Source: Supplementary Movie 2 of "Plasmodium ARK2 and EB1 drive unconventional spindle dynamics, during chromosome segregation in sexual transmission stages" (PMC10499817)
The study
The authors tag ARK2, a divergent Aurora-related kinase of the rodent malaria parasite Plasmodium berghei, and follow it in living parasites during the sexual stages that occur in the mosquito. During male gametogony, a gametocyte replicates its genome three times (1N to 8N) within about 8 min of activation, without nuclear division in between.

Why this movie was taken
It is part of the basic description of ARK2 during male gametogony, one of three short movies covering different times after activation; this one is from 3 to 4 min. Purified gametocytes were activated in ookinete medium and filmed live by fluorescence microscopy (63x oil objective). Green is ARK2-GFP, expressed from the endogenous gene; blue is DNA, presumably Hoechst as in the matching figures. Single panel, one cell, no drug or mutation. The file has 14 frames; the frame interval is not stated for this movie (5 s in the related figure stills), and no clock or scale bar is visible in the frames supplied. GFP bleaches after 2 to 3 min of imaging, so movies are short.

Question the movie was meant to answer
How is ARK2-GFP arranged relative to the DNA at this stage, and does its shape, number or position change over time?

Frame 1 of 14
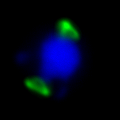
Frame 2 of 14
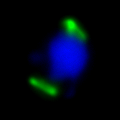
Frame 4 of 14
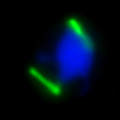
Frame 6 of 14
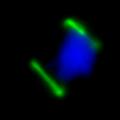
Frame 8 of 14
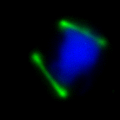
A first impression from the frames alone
ARK2 starts as open loops that close into single rods in both spindles at about the same time. Seen: in frame 1 the lower assembly is a hollow oval with two bright ends, and the upper is a triangular loop with a dark centre. By frames 2-3 both have collapsed into narrow bars. Inference: ARK2 may coat two or more separate microtubule bundles that zip together, or the surface of a barrel-shaped spindle that narrows as it lengthens. The open form could be an early capture state before the spindle becomes a tight rod. Because both loops close together, a shared nuclear signal is possible, but a focus change between frames could also close both.

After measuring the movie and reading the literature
Malaria spindles begin broad, then narrow into rods
In one dividing male malaria parasite nucleus, the two short structures marked by the kinase ARK2 first look broad and then narrow into thin rods within a few frames, but the cell was moving at that moment and a simple rotation could explain much of it.

The test that would decide this, a three-dimensional view of the spindle as it forms, cannot be made from these single-plane movies. What can be said is narrower than the first reader's claim.

During male gametogony a spindle forms rapidly for each round of genome separation. In frame 1 the lower ARK2 assembly is a bright outer bar with a weaker arc toward the DNA; the upper is a wedge with a dim interior. Two strands are resolved in 1 of 2 spindles, in one frame, with a dip only 6% below the weaker peak. A hole-filling test finds no enclosed hole above noise and thresholding finds none either; neither was validated on a synthetic ring. 'Broad, open-looking' stands; 'hollow oval' is not established.

Narrowing is clear in 2 of 2 spindles of this cell. Lower mid-width falls 12.5, 8.75, 6.5 px over frames 1-3; upper 11.75, 11.75, 9.0, 7.75 px over frames 1-4, about a frame later, with its far end still broad. 'At about the same time' is loose, and one nucleus cannot show a shared signal.

The main measurement against a structural change is movement: the DNA shifts 8.2 and then 4.1 px across the same intervals, then slows. A flat band turning edge-on could narrow both. Sharpness indices give no sign that frame 1 is defocused, though display rescaling limits them.

Of two other movies showing onset, 0 of 2 have a resolved loop. Movie 1 narrows clearly, 14.5 to 6.75 px, as length triples, but only after first widening. Movie 4 narrows weakly. Movies 3, 5 and 12 start with formed bridges.

I conclude that new spindles in these few cells tend to be broad and become thin as they lengthen, with rotation probably exaggerating the speed here. Fixed expansion images showing wide tubulin bands with scattered ARK2 are consistent. Zipping bundles, barrels or a kinetochore-capture state are untested inference.

The source paper prints the loop frame in Supplementary Fig. 2G and the broad start in Fig. 2B without comment; the text read describes points extending into bridges. Supplementary Fig. 4, with ARK2 two-colour stills, was not opened. The nearest paper opened describes the NDC80 focus-to-bridge change. What remains new is an open outline seen in one frame of one cell; loose arrays becoming bundles is known in human cells (abstract). Fast z-stacks of ARK2, tubulin and NDC80 at onset would decide: a rotating band keeps its three-dimensional width, while a zipping spindle loses it.

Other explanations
1) Cell rotation turning a flat or curved band from face-on to edge-on. For: DNA displacement of 8.2 then 4.1 px coincides with closure of both. Against: Movie 1 narrows gradually over about nine frames; but its rotation was not measured, and translation is only a proxy for rotation in either movie. About 0.4 as the main cause of the fast change; compatible with a broad early spindle. 2) Focus change or defocused foci. For: widefield, no z-stack mentioned; the far end of the upper spindle is blurred in frames 3-5. Against: frame 1 indices are no worse and bar and arc are separate at 7 px. About 0.15. 3) Two overlapping assemblies. For: rods cross in Movie 3. Against: two spindles and four final foci here. About 0.03. 4) Display rescaling. It may change background and apparent width, but frame 1 has the darkest background and the lower spindle is unsaturated (maximum 188-191 in frames 1-3). About 0.05 as the main cause. 5) Shared nuclear signal. Against: about a one-frame lag, one nucleus only, and the paper calls these cycles often asynchronous. Untested and not needed.

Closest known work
Nearest opened: PMC7340582 (passages): NDC80-GFP focus extends to a bridge in the same stage; TEM shows microtubules radiating from nuclear poles with kinetochores along them. Same process; what is left is a broad, DNA-facing open outline in live ARK2, from one frame of one cell. PMC10199041 (passages): EB1 on full-length spindle, tubulin dot elongates; no loop closing in passages read. PMC8789139 (passages): fixed U-ExM of spindles and MTOC; no closing loop in passages read. PMC12946202 (passages): ARK1-GFP focus to arc; no loop in passages read. PMC9701229 (not opened, abstract): loose microtubule arrays become bundles in human spindles, promoted by kinetochores with Aurora B; similar idea, other organism. PMC6826280 (not opened, abstract): CLASP bundles early fission-yeast spindles.

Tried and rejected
Thresholded Euler number: no hole in frames 1-3. Hole-filling: no enclosed hole above noise. Neither was validated on a synthetic ring. Intensity tracking dropped because of per-frame rescaling. Defocus disfavoured, not excluded, by sharpness indices. Movies 3, 5 and 12 start too late to test onset. Movies 6, 7, 10 and 11 not opened (five-movie limit). Four-sigma width not used because halo inflates it. Rotation in Movie 1 and a tilted-band model not tested; no calls remain.

